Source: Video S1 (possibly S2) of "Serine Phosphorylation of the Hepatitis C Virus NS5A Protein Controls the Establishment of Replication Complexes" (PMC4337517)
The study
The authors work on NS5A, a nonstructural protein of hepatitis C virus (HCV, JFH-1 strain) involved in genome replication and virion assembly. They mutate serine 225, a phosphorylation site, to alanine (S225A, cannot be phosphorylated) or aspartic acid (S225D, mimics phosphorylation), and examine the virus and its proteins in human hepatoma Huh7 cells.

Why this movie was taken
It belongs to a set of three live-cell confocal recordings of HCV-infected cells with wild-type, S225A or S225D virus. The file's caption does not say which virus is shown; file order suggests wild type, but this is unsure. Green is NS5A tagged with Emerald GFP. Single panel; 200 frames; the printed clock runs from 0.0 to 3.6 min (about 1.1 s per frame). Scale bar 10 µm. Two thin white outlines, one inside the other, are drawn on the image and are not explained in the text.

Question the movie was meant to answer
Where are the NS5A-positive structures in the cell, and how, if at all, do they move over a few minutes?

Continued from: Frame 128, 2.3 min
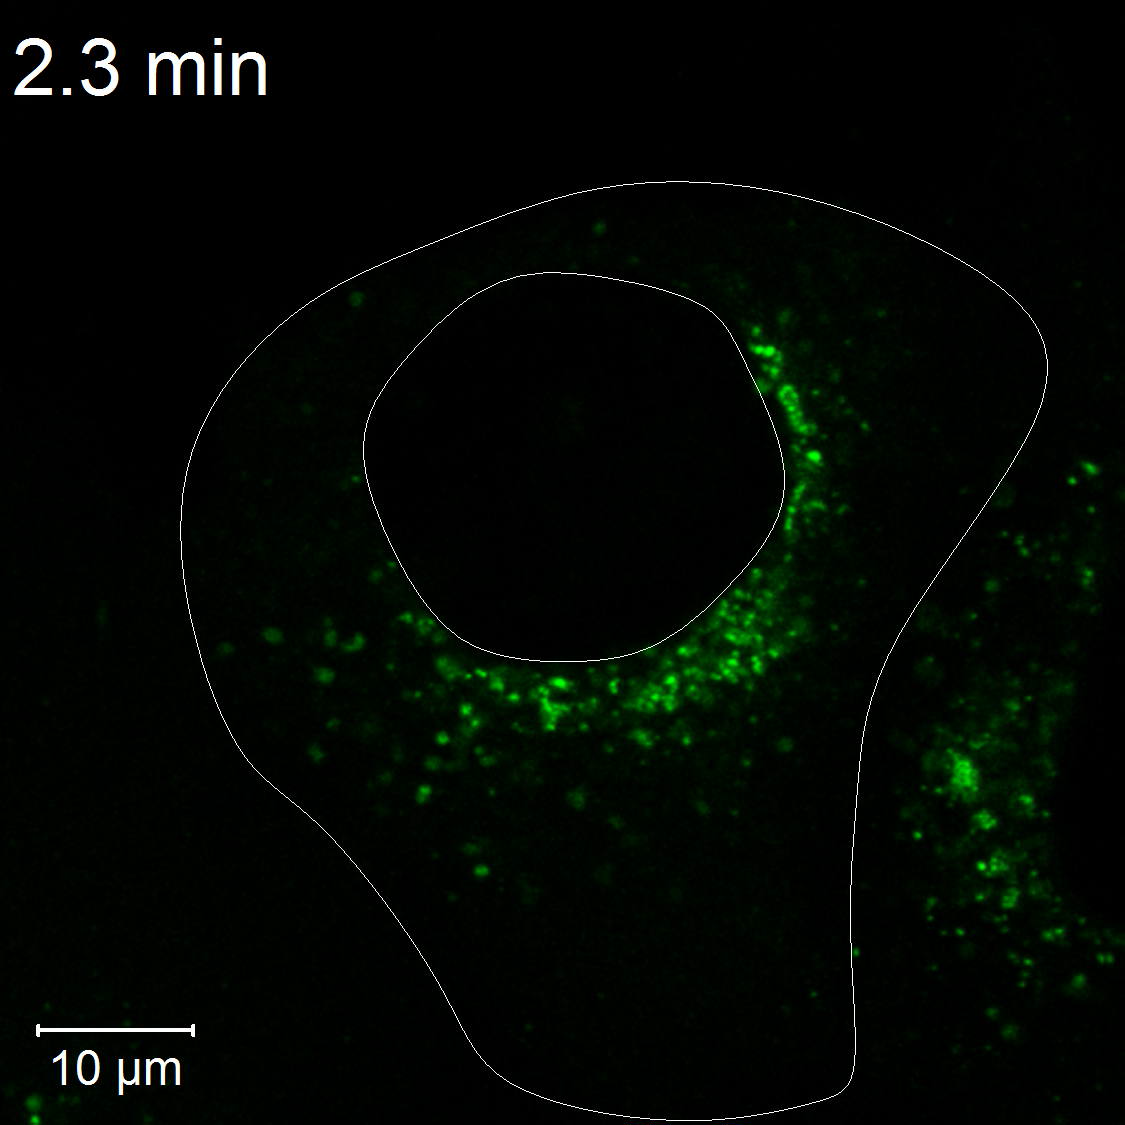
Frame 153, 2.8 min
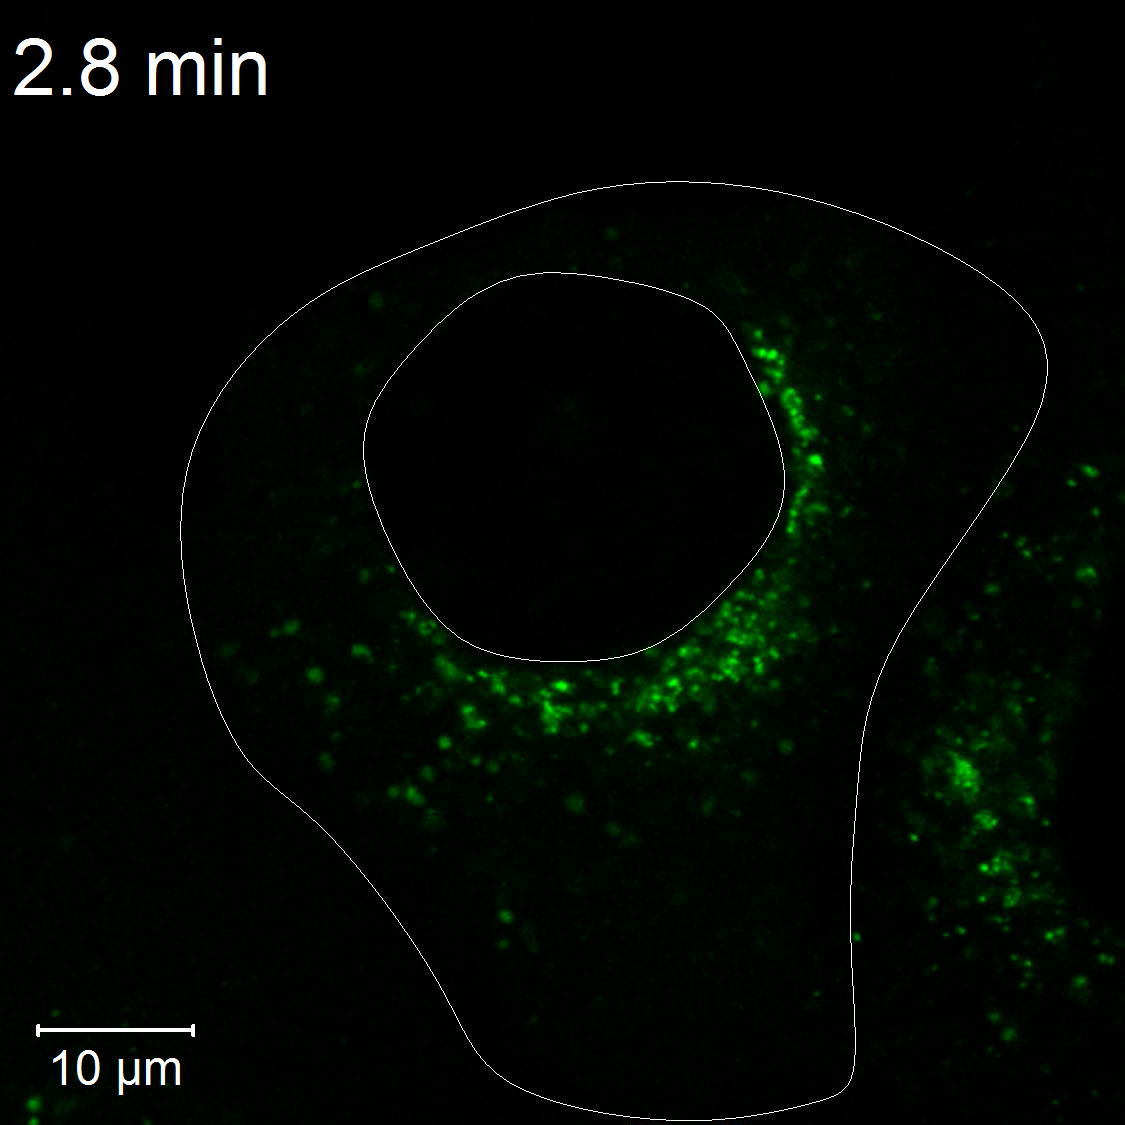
The cell restarts the NS5A cargo that had parked below the nucleus, so that stop was a pause, and any tether was reversible. The brighter focus first shifts sideways by nearly 2 µm beside a dim companion. It then runs outward, covering just over 2 µm in about 2 s, near 1 µm/s, before slowing and edging on, for more than 4 µm in all. Before it leaves, a small focus just beyond it jumps over 3 µm sideways and outward in about 2 s and later fades from view.

A dim focus emerges at the brighter one's leading side and pulls ahead, opening a gap of nearly 3 µm, then nearly halts while the brighter one closes on it. Two cargoes taking turns along a similar path suggest a shared microtubule or bundle, each with its own motors, probably kinesin, although tracks are not labelled. The gap argues against one rigid body.

On the flank, a compact cluster holds for several seconds, then travels about 4 µm away from the nucleus in some 5 s and ends as a short side-by-side pair, again consistent with loose links. The juxtanuclear crescent and a large dim body below it barely change, so the outward runs are not cell drift.

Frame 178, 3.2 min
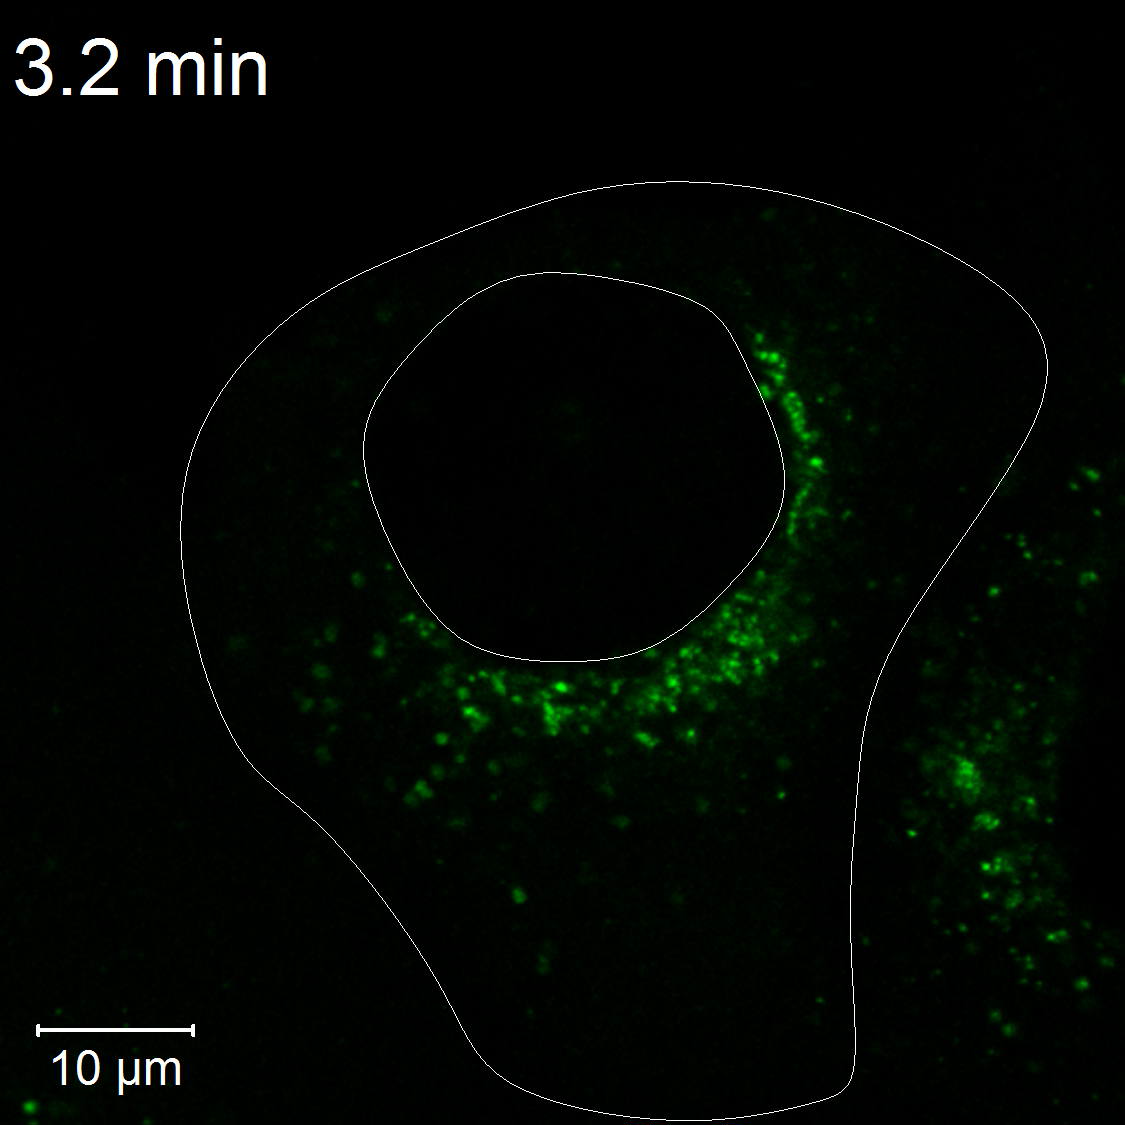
The cell sends its two outlying NS5A cargoes below the nucleus separate ways, so the earlier outward run has ended. The brighter focus moves sideways and slightly outward by about 1.5 µm over some 4 s, snaps most of that distance back within about a second, then creeps nearly 1 µm toward the nucleus. The dimmer one holds for roughly 10 s, then moves about 3 µm in several short steps, mostly sideways, and comes to lie against other dim bodies. Their spacing grows from about 2 to over 4 µm, which weakens the idea of one shared track, unless it is crossed or branched. So quick a reversal could be dynein taking over from kinesin, but recoil from a tether or a shifting microtubule would also fit.

The large dim body below the nucleus stays put for most of the interval, then travels about 2.4 µm sideways in its last 7 s. It remains visible throughout, so it moved as a unit. Nearby, a dim pair comes apart and one member moves about 3 µm inward at some 0.7 µm/s. Flank bodies rearrange by 1 to 2 µm, while the juxtanuclear crescent keeps its pattern, still consistent with anchored membranes.

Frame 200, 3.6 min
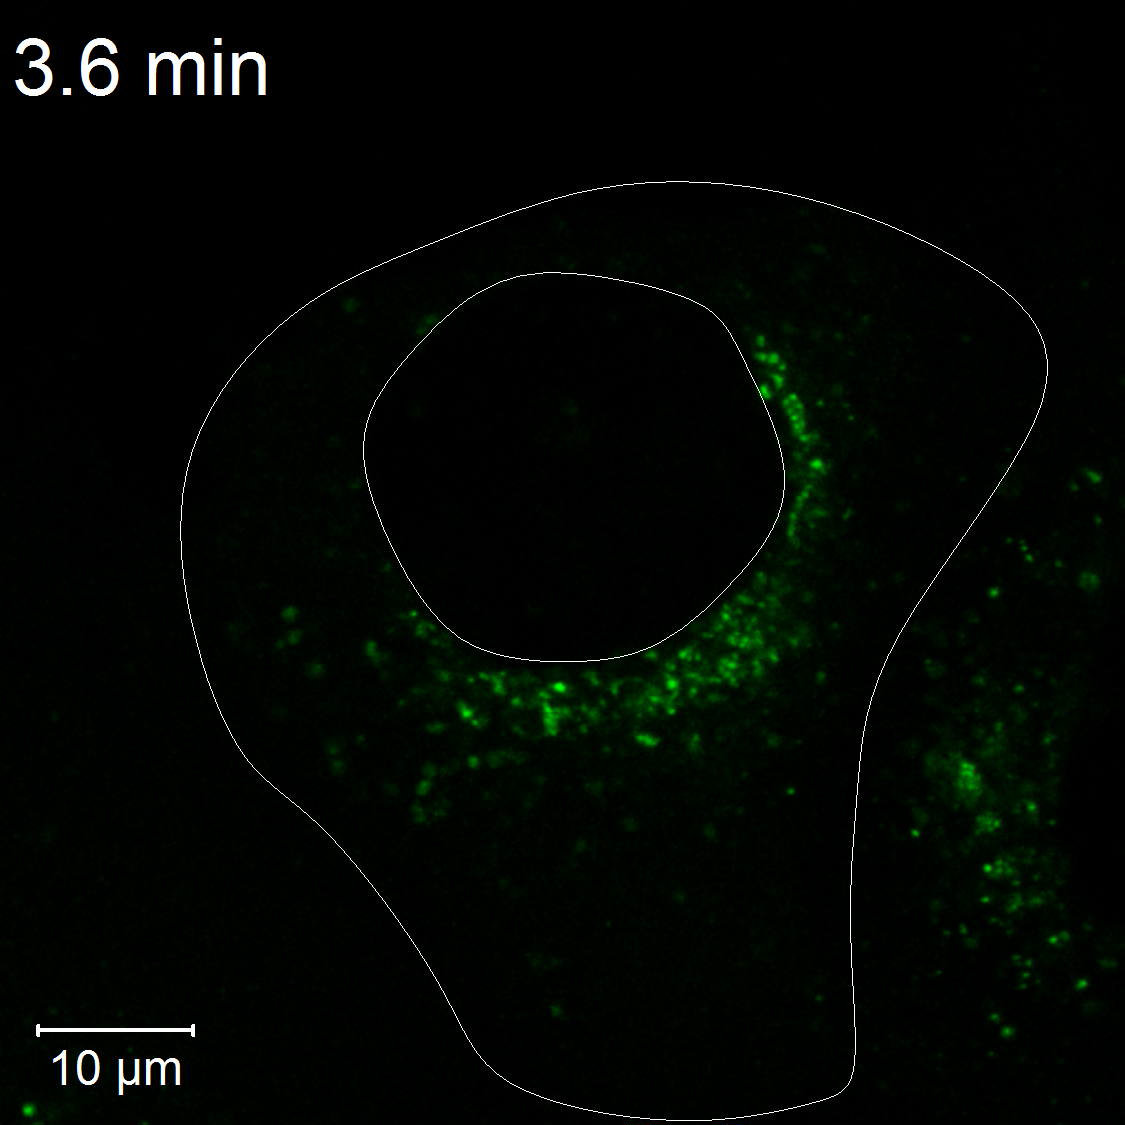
The cell ends the recording as it began, with NS5A bodies moving in separate bouts beyond a stationary juxtanuclear store. The brighter cargo below the nucleus holds for about 12 s and steps roughly 2 µm sideways. In the last few seconds it dims and runs more than 3 µm toward the nucleus at about 1 µm/s. The dimming may mean it is leaving the focal plane on the way in.

Farther out, one member leaves a dim pair and runs about 6 µm outward in 6 to 7 s, peaking near 1.6 µm/s, while the member left behind stays within about 1 µm. The runner fades near the base of the extension. A focus then appears about 3 µm to its side and ends slightly nearer the nucleus, perhaps the same cargo returning. Neighbouring cargoes therefore again choose opposite directions, as expected if motors are recruited cargo by cargo.

On the flank, one body holds for most of the interval, then moves about 4 µm away from the nucleus in roughly 4 s and parks.

The crescent keeps its pattern throughout, consistent with NS5A on anchored ER membranes. Whether serine 225 phosphorylation controls this mobility needs the other recordings.

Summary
This infected Huh7 cell appears to keep NS5A in two pools: a juxtanuclear store, probably on anchored ER-derived replication membranes, and outlying bodies and small foci that motors probably move intermittently. The store forms a one-sided crescent at 0.0 min and keeps its pattern to 3.6 min, apart from a slow shift of about 1 µm that foci in the neighbouring cell partly share.

The outlying structures start and stop independently. Around 0.2 min one larger body ran nearly 7 µm at 0.5 to 1 µm/s, and it parked among others by 0.6 min. Around 1.4 min a small focus ran nearly 7 µm outward in about 4 s. By 1.9 min it had reversed, and a second small focus had run outward; both had come back inward by 2.3 min. A brighter body moved outward, parked, restarted around 2.8 min, reversed around 3.0 min and ran inward at the end, while another focus ran outward after 3.2 min.

Pauses, runs at 1 to 2 µm/s and reversals suit microtubule motors, probably both kinesin and dynein. Such traffic could carry NS5A between replication and assembly sites, but neither is marked here.

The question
The movie answers it for one cell. NS5A lies in cytoplasmic foci, mostly in a crescent against the presumed nucleus, with other bodies on one flank and below; the 0.0 min frame shows this best. Mobility rises away from the nucleus: among tracked foci within 4 µm of it the median displacement over about 11 s is 0.1 µm, against 0.45 µm beyond 8 µm, where about a fifth move more than 1 µm. Movement is intermittent, in both directions and sideways, mostly over 1 to 4 µm, occasionally 6 to 7 µm in one run. The runs, pauses and reversals need the frames between those shown.

Membrane identity, tracks and motors remain unproven. The genotype is also open. The companion files are numbered first and third, so this is probably the second recording, which in the order wild type, S225A, S225D would be S225A. Other work found S225A NS5A more compact around the nucleus than wild type [PMC11926191], but one cell cannot settle which virus this is or show any effect of serine 225.

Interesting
1. The fastest runs, up to about 2 µm/s, were made by small foci near the resolution limit, while larger bodies mostly moved at 1 µm/s or less and similar small foci in the crescent stayed put. Replicon cells also hold large static and small dynamic NS5A structures [described in PMC7919264]. Size may limit speed, while anchoring decides whether a focus moves at all. Confidence is moderate, because crowding hides short movements in the crescent. Automated tracking with ER, lipid-droplet and microtubule markers, before and after nocodazole, would test this.

2. Bodies repeatedly paired, formed chains and separated (around 1.0, 1.4 and 1.9 min). They may be loosely tethered vesicles or droplets, or may share tracks. Separation is fairly certain; tethering is a guess. Fast volumetric or super-resolution imaging, and photoactivating one partner to look for NS5A exchange, would distinguish contact from fusion.

3. Two small cargoes went out and came back (1.4 to 2.3 min), so outward runs did not end in visible delivery at the cell edge. Opposing motors on one cargo could produce a search of the cytoplasm, perhaps until a lipid droplet or other partner captures it. The round trips are fairly certain; the search is a guess. Dynein or kinesin inhibition with labelled microtubules and droplets would test it.

